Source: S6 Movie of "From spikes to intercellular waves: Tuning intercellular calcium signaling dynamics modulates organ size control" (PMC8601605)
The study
The authors combine live imaging of the Drosophila larval wing imaginal disc (the epithelial organ that forms the adult wing) with a computational model of its cells joined by gap junctions. They ask how calcium signalling is organised across the tissue and how it relates to organ growth.

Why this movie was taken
It is one of a set of example recordings of calcium activity in unperturbed discs, filmed either in culture or, as here, in vivo. The genotype is nub-Gal4>UAS-GCaMP6f: the calcium sensor GCaMP6f (shown in greyscale, brighter when cytosolic calcium rises) is driven by nubbin-Gal4, which is expressed in the wing disc pouch, the region the study analyses. No drug or added stimulus is stated. Single panel; no structure is labelled in the frames. The printed clock runs from 00:00 to 20:00, apparently min:s, over 81 frames, so about 15 s per frame. Scale bar 100 µm. The paper does not detail the in vivo imaging set-up.

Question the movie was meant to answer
Does the calcium signal in the wing disc change over time inside the larva, and if so where, how far and for how long?

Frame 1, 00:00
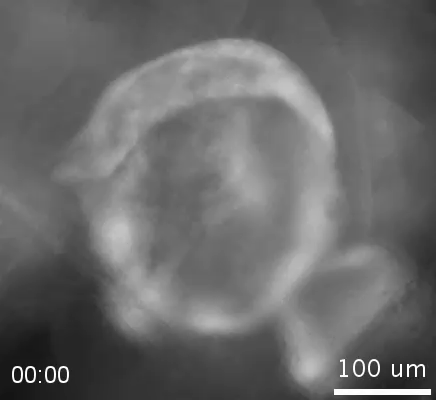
The wing disc is a flattened epithelial sac, and its pouch is the region of tall, narrow columnar cells that will become the wing blade, filmed here inside the larva with its hemolymph supply intact. From other work, Gq/PLC signalling makes IP3, which opens IP3 receptors on the ER; SERCA pumps the calcium back, and innexin gap junctions let IP3 and calcium pass between neighbours. A rise can therefore stay in one cell, spread to a local group or cross the tissue as a wave. GCaMP6f, driven by nubbin-Gal4, reports cytosolic calcium, and the recording asks which of these happens without an added stimulus.

At this moment the pouch shows a dim interior, an irregular brighter patch near its centre and a bright rim about 250 by 300 µm across. The rim probably reflects folded epithelium seen edge-on, with more sensor-bearing cells stacked in the light path, so its brightness alone does not show high calcium. The central patch could be cells with raised calcium or another fold. The smaller labelled structure beside the pouch is probably the haltere disc, a neighbour whose pouch also expresses nubbin. No tissue-wide calcium rise is evident, but one frame gives no baseline; only change over time can separate signalling from anatomy.

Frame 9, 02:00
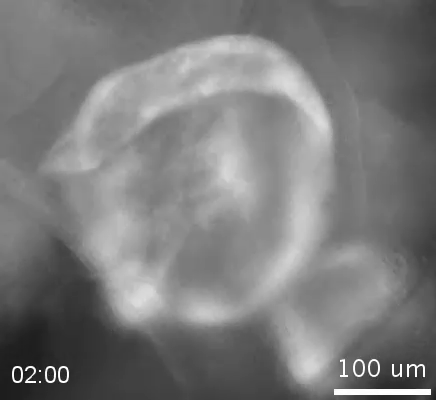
The pouch shows no calcium wave over these two minutes: no front crosses its dim interior. What clearly changes is the disc's posture. The larva probably squeezes and shifts it through body-wall or gut movements, because the outline tilts and stretches while the neighbouring, probable haltere disc shifts and goes in and out of focus too. Interior, rim and probable haltere disc also brighten slowly together, by about a tenth by 01:45. A change shared by separate organs suggests light or depth more than signalling.

The rim beside the pouch holds one bright spot until 01:45. Within the next 15 s that spot becomes diffuse and a neighbouring part of the rim brightens, just as the edge there is reshaped. Refolding, which stacks different cells in the light path, explains this most simply, although a local calcium rise passing between adjoining cells cannot be excluded.

The central patch persists but its compactness follows the movement: it has a tight core at 00:30, loosens while the disc is displaced at 00:45 and 01:00, and tightens again from 01:15. That reversal fits a fold moving through focus better than a brief single-cell spike, though a modest, sustained local calcium rise remains possible.

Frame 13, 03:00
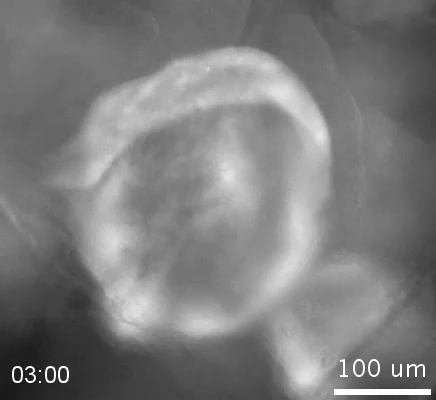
The pouch still sends no calcium wave through its cells: GCaMP6f stays low across the interior while the larva's movements keep deforming the disc. One corner of the pouch, already partly drawn out at 02:00, reaches farthest at 02:30 and recoils by 02:45. The probable haltere disc blurs and shifts in the same interval, as expected if body-wall or gut contractions move both organs.

The central patch is diffuse at 02:15, tightens into a brighter core during the 02:30 stretch and keeps a compact core after the recoil. That timing favours a fold or a change of focal plane, but the core's persistence leaves room for a sustained local rise in a few cells; pouch cells are only a few µm wide, so a core roughly 20 µm across would span several.

Between 02:45 and 03:00 the disc is nearly still, giving the cleanest comparison so far. The patch does not spread outward, so no calcium signal is visibly recruiting neighbours through gap junctions over those 15 s.

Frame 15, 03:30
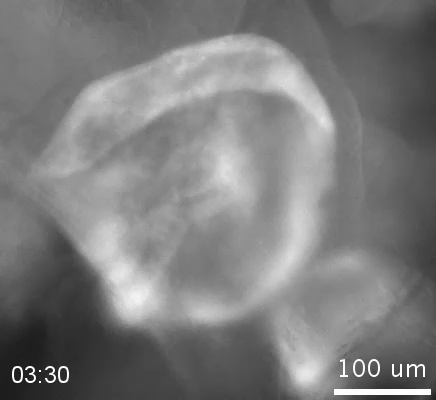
The pouch is pulled on again rather than signalling. Its cells hold a steady low calcium level through 03:15, then by 03:30 the same corner that was stretched at 02:30 is drawn out to a point. This time the probable haltere disc moves little, so the force probably reaches the wing disc locally, perhaps through an attachment to the body wall or trachea.

The stretch tests what the rim's brightness means. As the crease in the rim near that corner opens and the epithelium flattens, the bright band beside it spreads and dims, which supports stacked cells over high calcium there. The spot at the adjoining corner becomes more compact, probably because tissue gathers there, although a local rise is possible.

The central patch stays in place but its core softens, whereas it tightened in the earlier stretch, so posture and focus affect it without a fixed rule. In earlier work inside larvae, mechanical stress triggered slow calcium waves across the disc, which sometimes seemed to follow strong larval movements (PMC4980486); none is visible across the pouch yet.

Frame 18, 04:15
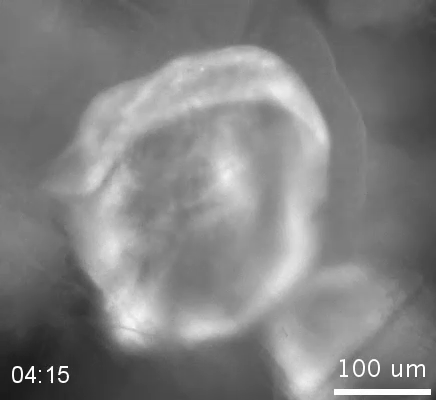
The pouch relaxes from a longer stretch, still without a calcium wave. Its corner is held far out from 03:30 to 04:00, whereas the earlier pull built up over about 30 s and was at its limit only at 02:30. The epithelium beside it begins to bow outward by 04:00, and by 04:15 the corner has largely recoiled, the crease has re-formed and the disc is rounder. This looks like elastic return once the load eases. The probable haltere disc blurs at 04:00 and sharpens again by 04:15, so the larva is probably moving both organs at that point.

As the tissue refolds, the rim beside the crease brightens into a band again, reversing the dimming seen during the stretch. That favours stacked cells. Release of mechanical load can also raise calcium in cultured discs, so a local response remains possible; it should fade while the fold persists. GCaMP6f shows no front moving from this rim into the pouch, and the central patch stays in place, again with a compact core.

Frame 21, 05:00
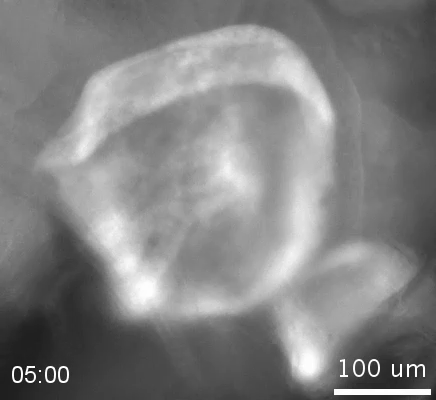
The pouch rests for 30 s and then is pulled again, with no calcium wave in either phase. From 04:15 to 04:45 its cells barely move, and the band beside the re-formed crease keeps its brightness. A brief calcium response to release of load might have faded by now, so this persistence leans further toward stacked cells, though calcium transients can outlast 30 s. The central patch also neither spreads nor fades, so no relay between neighbouring cells shows.

By 05:00 the crease has opened, the band beside it has dimmed as in the earlier stretch, and that side of the pouch is pulled straight. The rim below gathers into a row of compact bright spots, brightest at the adjoining corner. The probable haltere disc shifts and brightens at its tip in the same 15 s. Because it is a separate epithelium, shared movement, compression or refocusing is the simplest explanation; local calcium rises remain possible, and spots that outlast the stretch or fade without movement would help decide.

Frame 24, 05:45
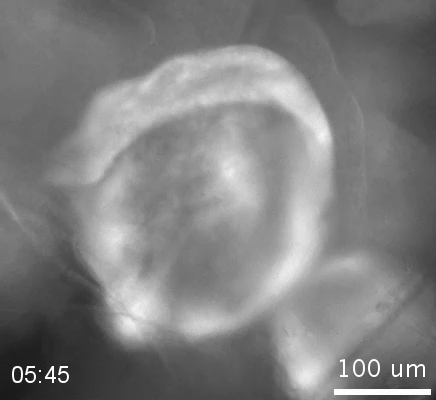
The pouch is held under tension and then let go, and its cells again show no calcium wave. The corner stays drawn out for 30 s, reaching farthest at 05:30. Within the next 15 s the crease re-forms and the disc rounds up, a fast recoil like the earlier releases.

The rim spots help separate posture from signalling. The brightest, at the adjoining corner, stays compact throughout the pull, then dims and splits into two softer patches as the tissue relaxes. The probable haltere disc's tip dims in the same step. That coupling favours gathered tissue over calcium, although a stretch-evoked rise ending on release would look similar. Fine strands sharpen across this corner at 05:45, perhaps tracheal branches or attachment fibres, so a change in focal depth probably contributes to the dimming.

The central patch holds its place through both phases, slightly softer after release, and GCaMP6f shows no spread from it or from the rim.

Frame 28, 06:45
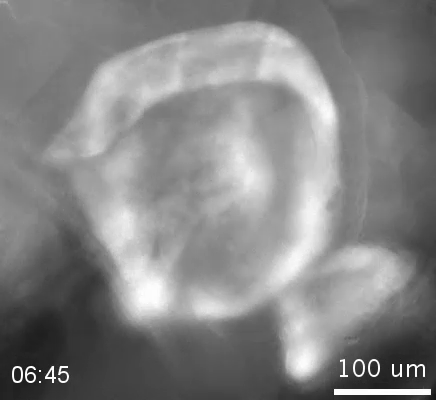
The pouch rests for 45 s and then is pulled again, with no calcium wave in either phase. From 05:45 to 06:30 the disc barely shifts, yet the outer of the two patches at the adjoining corner loses about a tenth of its brightness, nearly all by 06:15, while its inner neighbour loses only a few per cent. The tip of the probable haltere disc dims by about half as much over the first 15 s and then levels off too. Because both organs settle together after release, slow unfolding or a small change in depth explains the fading best. Rim cells clearing a modest calcium rise through SERCA would look similar, and the fine strand crossing the patches stays sharp, so this is not excluded.

By 06:45 the drawn-out corner, straightened side and single compact bright spot all return within 15 s. The strand disappears and the probable haltere disc shifts and brightens at its tip, so gathered tissue and refocusing remain likely; a stretch-evoked calcium rise would repeat in the same way. The central patch persists in both phases, and GCaMP6f shows no wave crossing the pouch.

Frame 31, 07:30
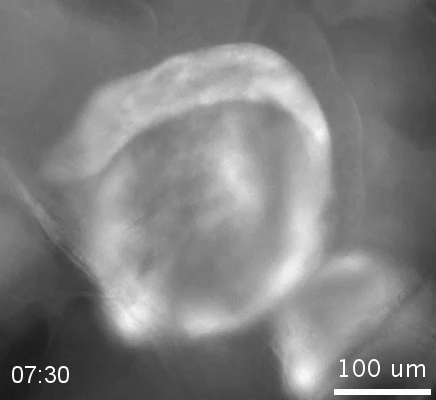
The pouch is held under tension until 07:15 and recoils by 07:30, again without a calcium wave, but its rim spots no longer follow the pull exactly. At 07:00 a second compact spot brightens just above the one at the adjoining corner. By 07:15 it has merged into a softer band and the corner spot has dimmed, although the opposite corner is still drawn out. In the earlier pull the corner spot dimmed only on release. A brief rise in a group of rim cells, cleared within about 15 s, is possible. However, the probable haltere disc also changes shape at 07:00 and returns at 07:15, so a shared shift in depth is at least as likely.

On release the crease re-forms and the spot dims further. Fine strands sharpen again, now traceable from outside the disc to this corner, which fits a trachea or attachment fibre that could transmit force. The central patch tightens at 07:15 and softens on recoil without recruiting its neighbours.

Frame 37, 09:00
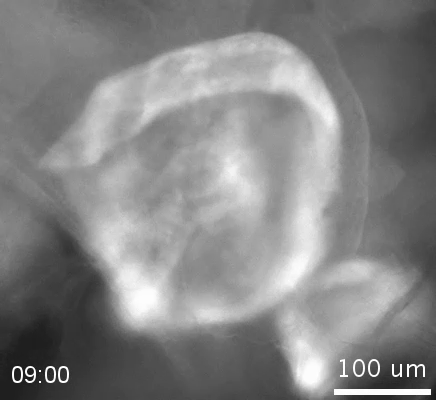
The pouch rests for about 75 s, its longest pause in several minutes, and is then pulled again, with no calcium wave in either phase. At 07:45, as the tissue finishes refolding, the rim between the crease and the adjoining corner brightens into a patch. It holds until 08:45 without spreading, then is drawn out as that side straightens at 09:00, which suits stacked cells better than a brief calcium transient.

At the corner, the outer part of the spot again fades during rest, mostly by 08:00, while the inner part persists. The probable haltere disc's tip dims over the same period, and both become bright and compact at 09:00. The same pairing followed the release at 05:45, so slow relaxation or a shared change in depth is again the likelier cause, though a stretch-evoked rise in both organs is not excluded.

The central patch keeps a compact core throughout, and GCaMP6f shows no relay from it to surrounding cells.

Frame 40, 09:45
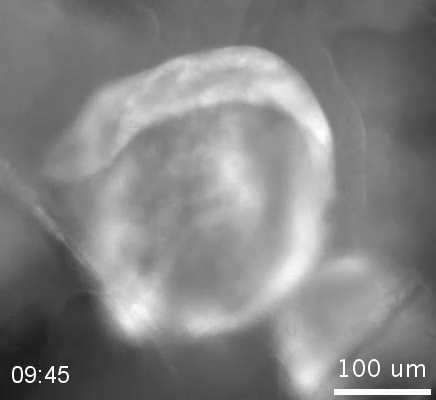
The pouch is held under tension for about 30 s and then recoils, again with no calcium wave crossing its cells. The corner stays drawn out through 09:30; by 09:45 it has pulled back, the crease has re-formed and that side has rounded up. On release the spot at the adjoining corner loosens, the probable haltere disc's tip dims, and the strand outside the pouch sharpens. This repeats the earlier releases, so unfolding and a shift in depth remain the simplest explanation.

The central patch behaves a little differently: its core is tightest at 09:15 and softens by 09:30, before the recoil. A small calcium rise and fall in a few cells is possible. However, the probable haltere tip softens at 09:15 and sharpens again at 09:30, which suggests the tissue is moving through the focal plane. GCaMP6f shows no spread from the core into neighbouring cells, so nothing here indicates gap-junction relay.

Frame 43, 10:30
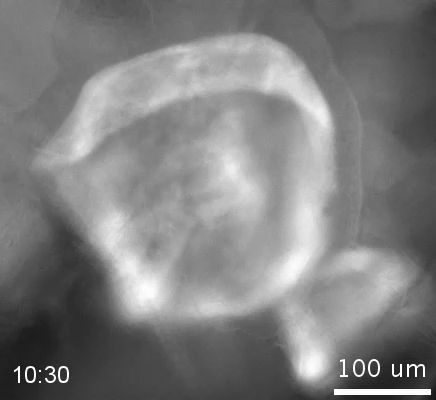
The pouch rests only briefly before the larva pulls on it again, and its cells still carry no calcium wave. The disc stays rounded until 10:00. By 10:15 the usual corner is drawn to a point and the side below it is straight, and both are held at 10:30. Pulls so far have begun roughly 75 to 135 s apart, an irregular spacing that suits larval movement better than a calcium oscillator within the epithelium.

At 10:00 the outside strand resolves into several fibres meeting the adjoining corner, which favours a branched trachea or attachment fibres. As the pull begins they drop from view, the corner spot compacts and the probable haltere disc's tip brightens, repeating the earlier pairing. By 10:30 the rim above that corner sharpens into a row of spots, but nearby pouch texture sharpens too, so focus explains this better than calcium passing from cell to cell.

The central patch keeps its place, with a compact core under tension, and GCaMP6f shows no spread from it.

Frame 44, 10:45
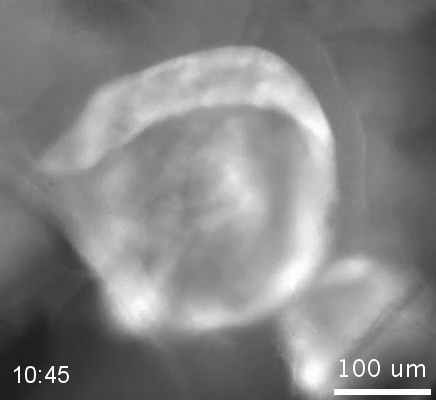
The pouch stays under tension while the larva shifts the whole disc, and no calcium wave crosses its cells. The wing disc, its drawn-out corner included, and the probable haltere disc all slide roughly 8 to 14 µm in much the same direction within 15 s. The corner keeps its pulled-out shape as it travels, so whatever draws on it moves along with the organs. Body wall or trachea moving with the larva would do this; an anchor that stayed still would have changed the stretch.

The row of rim spots seen at 10:30 has spread and dimmed, and the spot at the adjoining corner has softened, although the pull has not released. Rim cells clearing a brief calcium rise could look like this. However, the pouch texture and a small dark gap beside the row blur in the same step, supporting the earlier reading that focus and tissue posture shaped the row. The haltere tip stays compact, so any change in depth is not uniform.

The central patch travels with the tissue and its core softens; GCaMP6f shows no spread into neighbouring cells.

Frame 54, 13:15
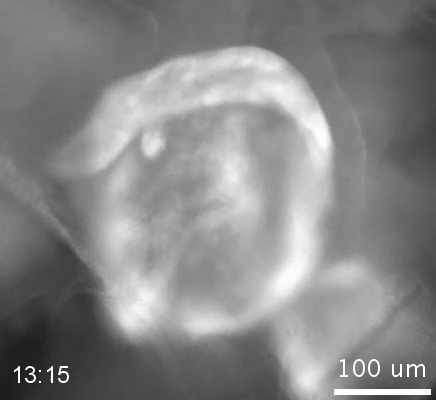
A small group of pouch cells just inside the rim, near the crease, raises its cytosolic calcium, the clearest local signal so far. The pouch relaxes by 11:15 and is drawn out again by 12:00, without this spot in either posture. GCaMP6f leaves the first trace there at 12:15, a faint spot at 12:30 and a strong one at 12:45. By 13:15, with the pouch relaxed again, a patch about 20 by 25 µm is bright. Because it grows through both tension and release, folding or refocusing explains it poorly.

At 12:45 the signal spans only about 15 µm, so the patch has probably recruited neighbouring cells. IP3 or calcium passing through gap junctions into cells able to release their own ER stores would do this, though neighbours responding independently is possible. The patch remains sharply bounded and most of the pouch is unchanged, so this is a local transient, not a wave. Similar confined signals that travel only a short distance were seen earlier in discs inside larvae (PMC5317010). The pull beginning by 12:00 could have triggered it, but earlier pulls gave no such response.

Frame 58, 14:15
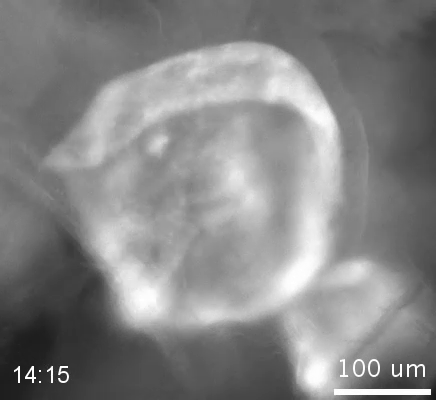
The local group of pouch cells beside the crease drives its calcium higher still, holds it and has probably begun to clear it by 14:15. GCaMP6f keeps brightening until 13:30, when the centre reaches the display limit, and stays that bright to 14:00 while the disc remains relaxed. The patch keeps much the same size and sharp border throughout. Recruitment of neighbours has therefore stalled, perhaps because too little IP3 or calcium crosses the gap junctions to trigger release in the next cells. GCaMP6f itself responds within about a second or so, so the sustained brightness suggests continuing ER release or calcium entry rather than slow sensor decay.

By 14:15 the patch is dimmer and smaller, with a remaining core. SERCA and plasma-membrane pumps would produce such a fall, but the pouch is pulled again in the same step, the corner spot compacts and the probable haltere tip brightens, so refocusing may contribute. Tension alone is a weak explanation, since the patch first brightened under tension. No wave has left it.

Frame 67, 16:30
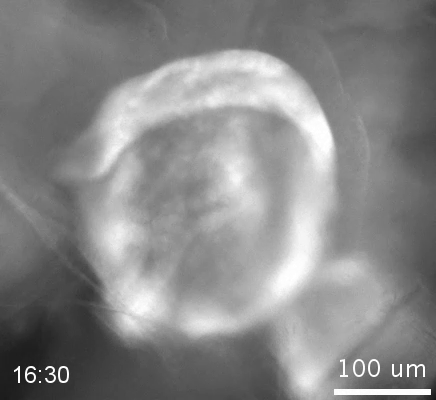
The local group of pouch cells beside the crease has returned to low calcium, ending a transient of a little over two minutes that never became a wave. GCaMP6f falls to a faint trace by 14:30 and is indistinguishable from the surrounding pouch by 14:45, so the decline takes about 45 s or less, faster than the rise. SERCA and plasma-membrane pumps probably restore the baseline once IP3-driven release stops.

The next pull gives a useful control: at 15:15 and again at 15:45 the corner is drawn out much as at 14:15, yet the bright patch does not return. That strengthens calcium clearance over refocusing and shows that stretch alone does not reliably trigger this group, though its receptors could still be refractory.

By 16:30 the disc has relaxed, and the rim around the re-formed crease brightens as in earlier releases, probably from stacked cells. The central patch persists without spreading.

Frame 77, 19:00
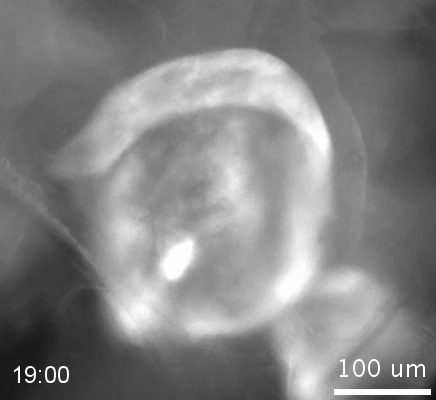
A second group of pouch cells raises its calcium, in a different place from the group beside the crease: deeper in the pouch, between the central patch and the adjoining corner. GCaMP6f shows nothing there at 17:45, a faint patch about 15–20 µm across at 18:00, and a saturated one at 18:15. The first group took about 75 s to climb from its first trace to saturation, so this onset is stronger and faster. No fold or focus shift in this movie has produced such brightness, so a real calcium rise is by far the best reading.

The patch is about 35–40 µm long at 18:15 and 45–50 µm by 19:00. Nearly all the lengthening is at the end facing the corner, at roughly 0.25 µm/s, slower than calcium waves in discs inside larvae (about 0.8 µm/s, PMC4980486). Dozens of narrow columnar cells are probably involved, with IP3 or calcium perhaps passing slowly through gap junctions. Its elongation follows a faint line in the tissue, so a fold or anisotropic coupling may shape it. The border stays sharp and no wave crosses the pouch.

The corner is drawn out at 17:45, about 15 s before the first trace, and then eases. Mechanical triggering is possible, but most pulls evoked nothing similar.

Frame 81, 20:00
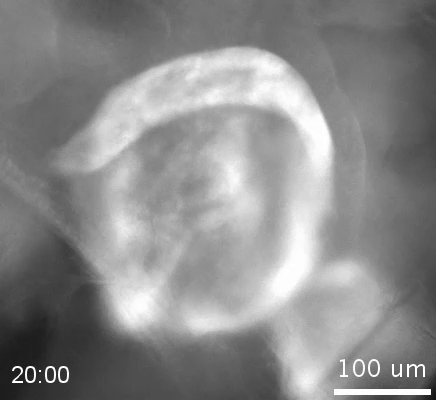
The second group of pouch cells clears its calcium, ending another transient of about two minutes that never became a wave. The patch changes little to 19:15, shrinks by 19:30, is a core about 30 µm long at 19:45 and has gone by 20:00. Pumping by SERCA and the plasma membrane has probably overtaken ER release. The signal retreats toward its middle, perhaps because the edge cells had risen less, although a saturated display would shrink this way even if all cells dimmed together.

The decline runs through a pull at 19:30 and the easing that follows, and the faint tissue line through the site remains visible, so lost focus or unfolding explains it poorly. That line is therefore probably a fold along which the patch lay.

Across 20 minutes in the larva, GCaMP6f reports two clear local, multicellular transients at separate sites. Pouch interior, rim and probable haltere disc also brighten slowly by nearly half, all in the same proportion. A shared change in light or depth explains this more simply than signalling, though a slow rise in resting calcium is not excluded. Limited IP3 production probably keeps gap-junction spread short, but this movie cannot test that.

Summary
The wing pouch is an epithelium of narrow columnar cells that can share IP3 and calcium through gap junctions. From other work, IP3 opens ER calcium stores and SERCA refills them. For the first 12 minutes GCaMP6f reports no clear transient, while larval movements probably cause the repeated stretch and recoil of the disc. Most rim changes follow this movement, so stacked or refocused tissue explains them best. A group of cells beside the crease then raises its calcium from 12:15, is brightest from 13:30 to 14:00, and is back at baseline by 14:45. A second group, between the central patch and the adjoining corner, appears faintly at 18:00, saturates by 18:15, lengthens to 45–50 µm by 19:00, and clears by 20:00. Both patches grow but stay sharply bounded, so limited gap-junction relay is plausible, though the movie does not show the molecules. The central patch persists and is probably mostly a fold; another disc filmed in vivo for the same study also keeps a bright centre. Pouch, rim and probable haltere disc brighten together by nearly half over the movie, which a shared optical change explains more simply than signalling.

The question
Yes: calcium changes over time in this disc inside the larva. The movie answers clearly that local signals occur, but only partly how they arise or how typical they are. One transient lies just inside the rim near the crease, reaches about 20 by 25 µm and lasts a little over two minutes (12:15–14:30; absent at 12:00 and 14:45). The other lies deeper, reaches 45–50 µm and lasts about two minutes (18:00–19:45; absent at 17:45 and 20:00). No wave crosses the pouch. Movement, focus and 15 s sampling could hide weak or brief signals, and one disc gives no reliable frequency.

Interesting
1. Each active group stays bright for about 45 s or longer behind a sharp border. IP3 may be too low outside to recruit more cells, or those cells may be poorly coupled; in other discs, waves stop at or soon after the edge of cells lacking Inx2 (PMC4980486). I am confident in the border, but not its cause. Faster confocal imaging with innexin or IP3-receptor knockdown would test this.

2. Both groups first show about 15 s after the corner is seen drawn out, yet most pulls evoke nothing. Stretch may act only on primed cells, or the overlap may be chance. Earlier work inside larvae found that mechanical stress triggers disc waves, sometimes apparently after strong movements (PMC4980486). Confidence in a link here is low. Controlled stretch, with and without blocking mechanosensitive channels such as Piezo, in many discs would test it.

3. The second patch lengthens along a faint tissue line, almost only toward the corner, at roughly 0.25 µm/s. A fold may shape its appearance, or cells may couple more strongly in that direction. I am fairly sure of the elongation, but unsure of its meaning. Membrane and compartment markers in three dimensions, plus dye transfer or local IP3 uncaging, would separate these.

